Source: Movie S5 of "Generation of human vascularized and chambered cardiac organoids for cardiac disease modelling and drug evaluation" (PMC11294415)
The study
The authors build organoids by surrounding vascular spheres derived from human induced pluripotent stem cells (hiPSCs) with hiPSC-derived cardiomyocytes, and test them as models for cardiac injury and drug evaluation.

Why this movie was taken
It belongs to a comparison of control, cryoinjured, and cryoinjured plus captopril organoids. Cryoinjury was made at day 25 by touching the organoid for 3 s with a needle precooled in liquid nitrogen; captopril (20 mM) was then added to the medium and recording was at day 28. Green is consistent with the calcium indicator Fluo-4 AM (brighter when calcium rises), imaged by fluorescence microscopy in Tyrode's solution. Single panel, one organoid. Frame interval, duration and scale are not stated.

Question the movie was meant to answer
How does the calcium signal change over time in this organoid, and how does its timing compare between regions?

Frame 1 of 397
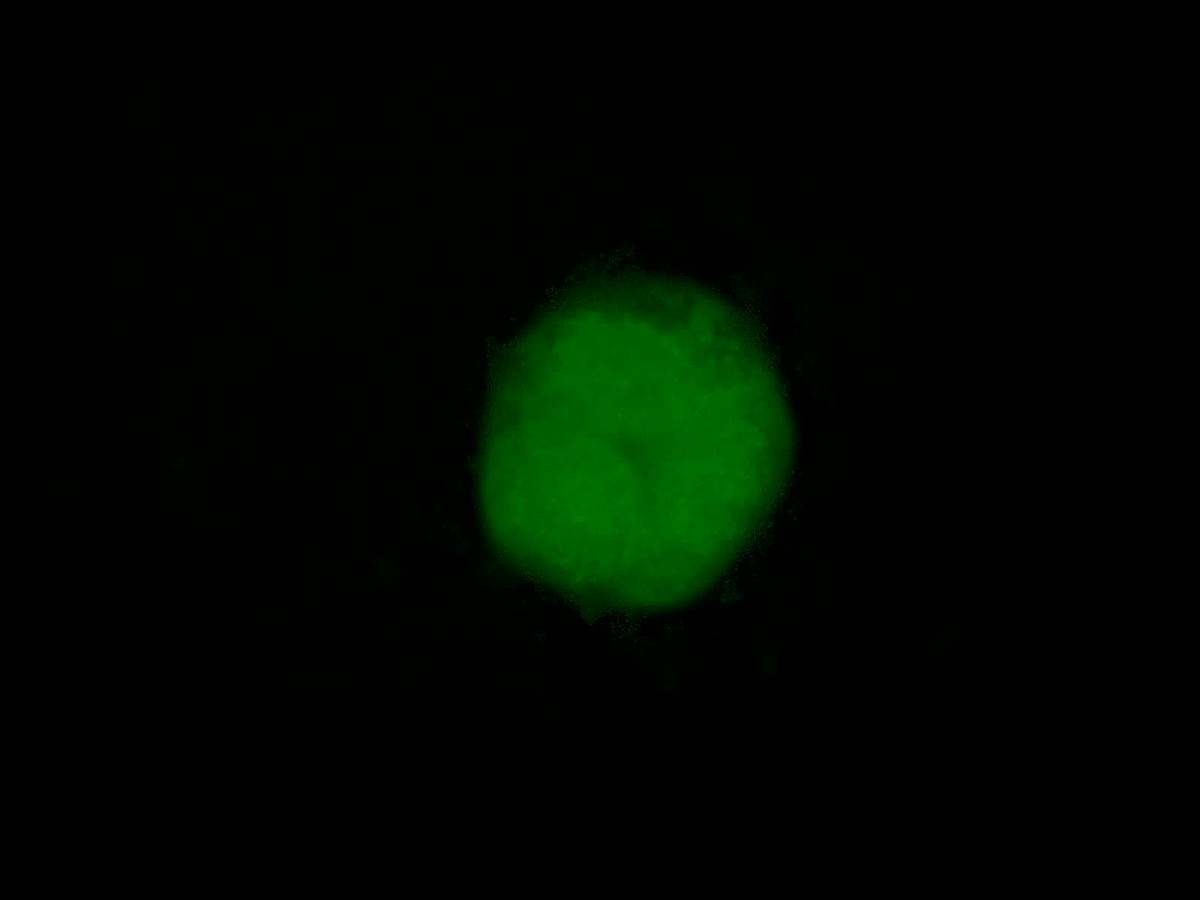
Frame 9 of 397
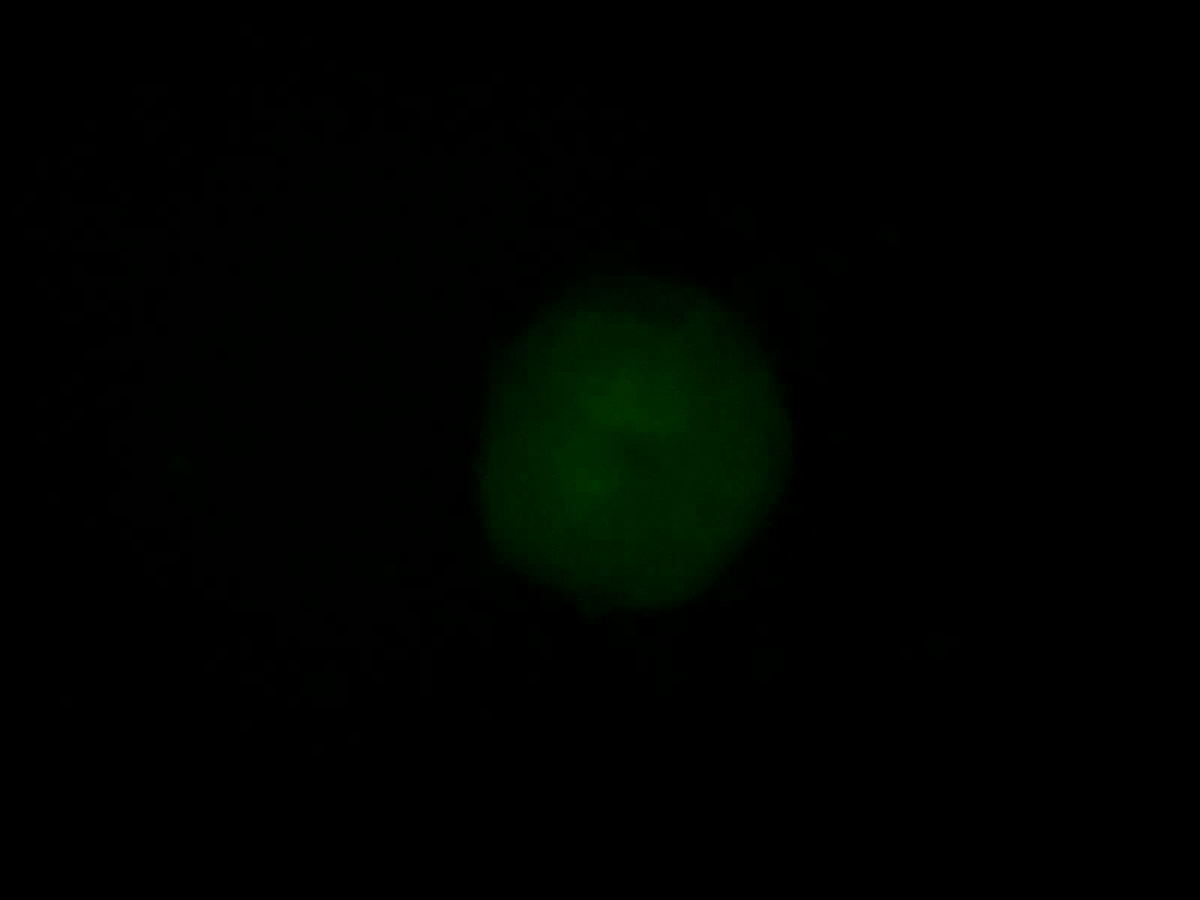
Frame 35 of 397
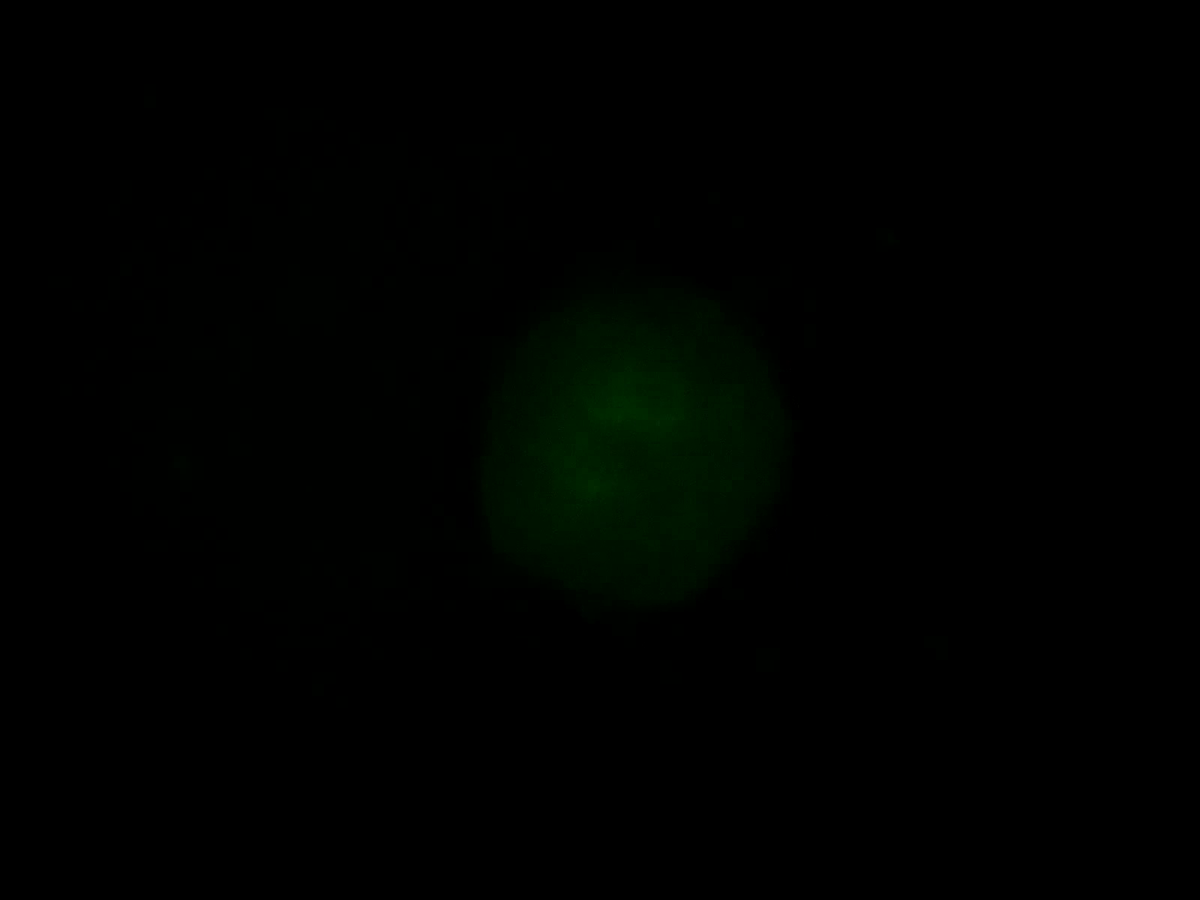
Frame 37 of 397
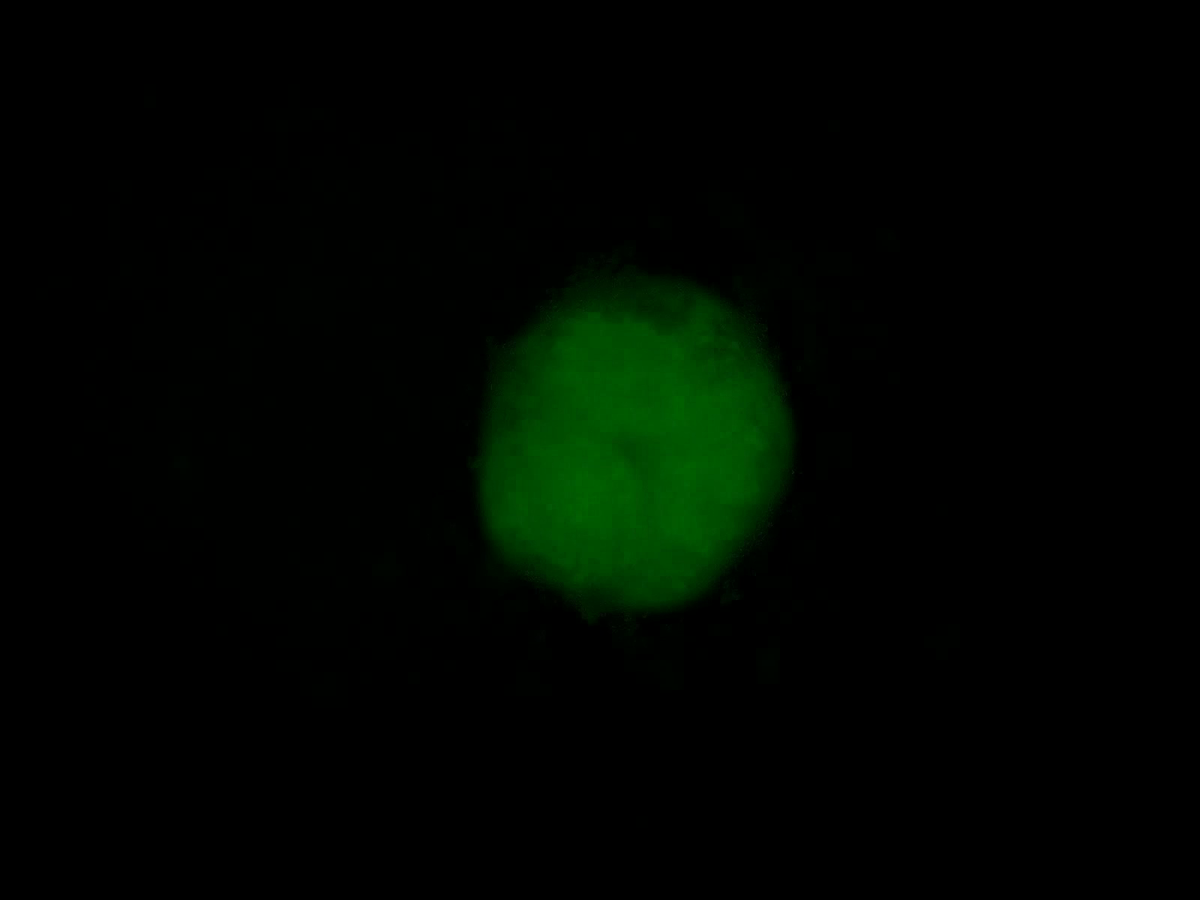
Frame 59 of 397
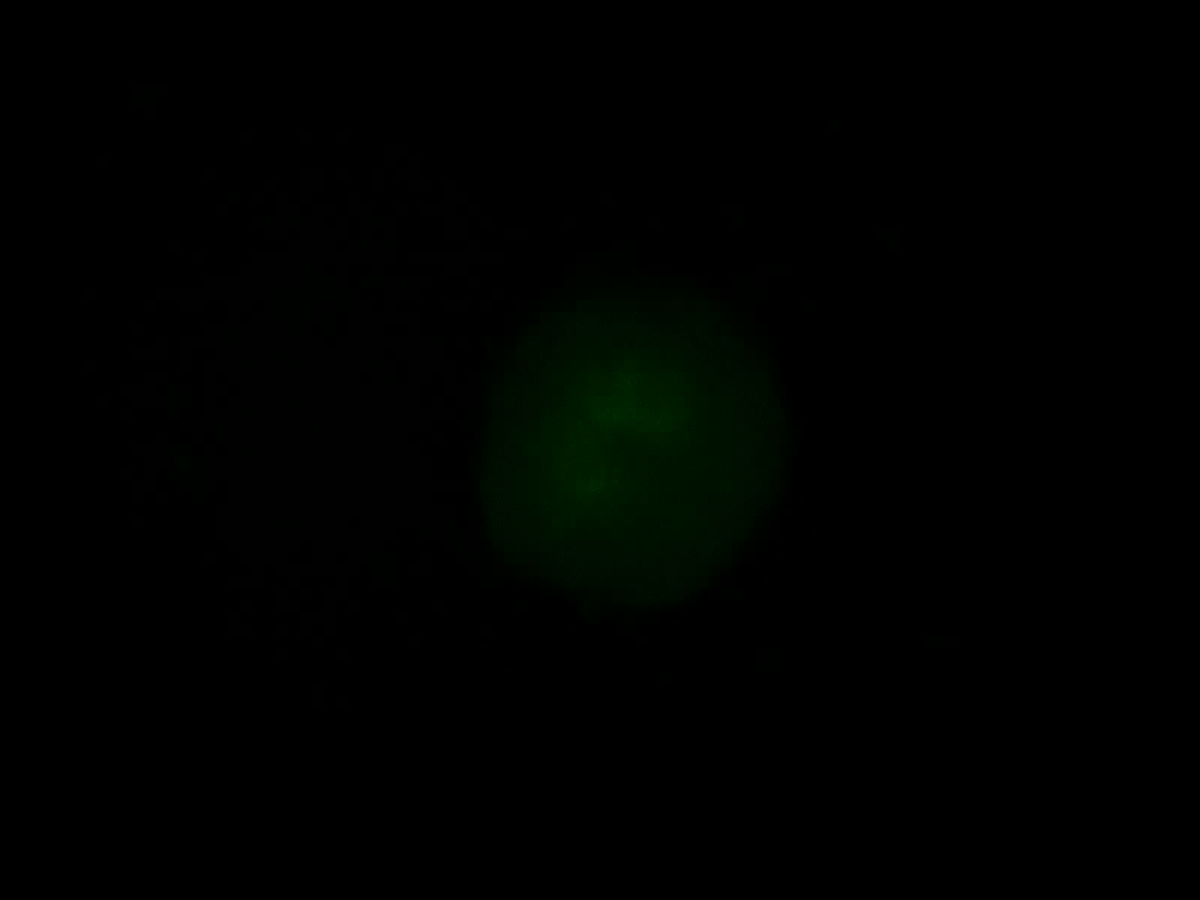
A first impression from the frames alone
One early beat followed by a fully compensatory pause, on an otherwise regular clock. Seen: onsets near 35, 70, 113, 151 and 190, and peaks near 39-40, 74, 117, 155-156 and 194. All except the second fit a steady interval of about 38.7 frames. Extrapolating back also puts a peak near frame 1, which was just past its crest. The second beat comes about 4 frames early, and the next lands almost exactly where the unperturbed rhythm predicts (35+43 is about 2x39). My notes called this variable pacemaker timing, but independent jitter would shift every later beat. Established: in the heart, a full compensatory pause suggests that an extra beat did not reset the dominant pacemaker. Inference: a second focus may have fired early without resetting the main one, or the pacemaker may correct its phase. With one early beat, coincidence is a serious alternative.

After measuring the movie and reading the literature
Early heart-organoid beat; its apparent compensation did not repeat
In one movie of a beating human heart organoid, one of two early beats was followed by a matching long pause and the other was not, so the movie does not support an undisturbed underlying pacemaker.

Two tests come first. Timed stimulation, or hundreds of beats with timestamps, would settle whether the pacemaker resets; neither can be run here. And a check of the recording's clock came out partly against me: the long pause is the cycle best improved by a 4.3-frame stop.

Heart tissue driven by one pacemaker can reveal itself when a beat comes early. If the next beat lands where it would have fallen anyway, the pacemaker was not disturbed. The first reader saw this in stills reaching frame 212 of a calcium movie of one human cardiac organoid, probably cryoinjured and given captopril.

The early pair is there. After dropping two frames in every ten that are overwritten by the following one, beats 1, 3, 4 and 5 lie on a 38.7-frame grid within 0.03 frame, beat 2 is 4.3 frames early and beat 3 is on time.

The rest of the movie removes the inference. Beat 6 is 4.8 frames early, at the same point of the cycle, and the next interval is 39.8 frames, like the 39.5, 40.1 and 39.2 that follow. So 1 of 2 early beats is compensated. Successive intervals are not significantly anticorrelated (r = -0.38, p = 0.24), though nine pairs give little power. Neither other calcium movie shows a full compensatory pause (0 of 2), but the control had no clear early beat to test.

Both early beats light the organoid in the usual order, with map correlations of 0.90 to 0.96, and are not smaller. The same measurement finds asynchrony in the cryoinjury movie. Timing differences well below a frame would escape it.

Some facts oppose simple jitter. The three odd intervals lie 7 to 11 standard deviations from the other seven, so these are discrete events. The signal also pauses in its decline near frames 103 to 107. These frames are not duplicates in the pixels, yet a timing fault is not excluded; if real, the pause disappears and beat 2 also reset the rhythm. Frames lost late in the quiet phase before the early beats are not excluded either.

The source paper plots two transients per group in Figure 4B and reports amplitude and time to peak, not interval sequences. Interval variation with outliers is established in hiPSC heart aggregates (PMC6403385), and resetting by late-cycle stimuli has been measured in such spheroids (PMC12900431).

Seen: one compensated and one uncompensated early beat in one organoid. Inferred, at about 60%: occasional early firing of a resetting pacemaker, with one chance compensation. A time-base fault is next at about 20%.

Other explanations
1. Recording or re-encoding time-base fault (about 20%). For: two frames in ten are already lost, no timestamps; a 4.3-frame clock stop at frame 103 best fits the long pause, and 43.0 - 4.3 = 38.7, a normal interval. If so, beat 2 also reset the rhythm and there was no pause at all. Against: frames 104-107 are not duplicates in the pixels; the lost-frame pattern stays strictly periodic; the test also favours a stop in the short cycle before beat 6.
2. A second site or trigger that resets the rhythm on some occasions and not others (about 12%). For: discrete deviations. Against: both early beats come at nearly the same phase (34.4/38.7 = 0.89, 33.9/38.7 = 0.88), so one phase response curve predicts the same outcome; same maps at the achieved resolution.
3. A second focus that never resets the main pacemaker, the original reading (about 5%). For: beats 1-5; beats 7-10 creep back toward the early grid (-3.7 to -1.1). Against: beat 6; the creep is equally a lengthening from 38.7 to about 39.7 frames; no regional transient was seen in the pause.
Remaining 3%: other.

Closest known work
Nearest: PMC6403385 (opened, passages): inter-beat intervals of spontaneously beating hiPSC-cardiomyocyte aggregates, 900-3000 beats each; consecutive intervals generally positively correlated (r -0.02 to 1.00), and outlying intervals are filtered out as noise or ectopic beats. Same: spontaneous interval variation with outliers in hiPSC aggregates. Differs: field potentials, no cryoinjury, outliers not analysed.
PMC6773847 (opened, passages): beat rate variability in hESC/hiPSC cardiomyocytes, mostly ellipsoid Poincare plots; arrays and drugs differ.
PMC12900431 (opened, passages): phase response curves of hiPSC-cardiomyocyte spheroids; a late-cycle stimulus shortens the cycle and the rhythm is re-established with a shifted phase. Beat 6 looks like this; but stimuli there are light-driven, and spontaneous early beats are not the subject.
PMC8802108 (opened, passages): counts extreme long intervals in hPSC-cardiomyocyte clusters.
Left as new: only the instance, two early beats with different sequels in one organoid. Searches returned no direct report of a compensatory pause in hiPSC tissue among titles and openings.

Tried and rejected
(a) Uncorrected beat times: frozen blocks shift onsets by up to 2 frames and exaggerate the pair (32.8 then 44.7; corrected 34.4 then 43.0). (b) 'Keep the first frame of a block': interval scatter grows (SD 3.33 against 2.82). (c) First pass on the cryoinjury movie used the wrong frozen phase and gave lag-1 r -0.69; with frames ending in 2 and 3 dropped it is -0.31. (d) Local blocked firing in the pause: no regional transient in coarse-grid traces, only a faint tissue-wide plateau. (e) Template extrapolation of diastole was dominated by bleaching offsets. (f) My first test for inserted frames used a backward jump, the wrong model for a stall, and wrongly suggested no gain (0.084); the proper stall model gains (0.048). (g) Early beats as smaller transients: not seen.

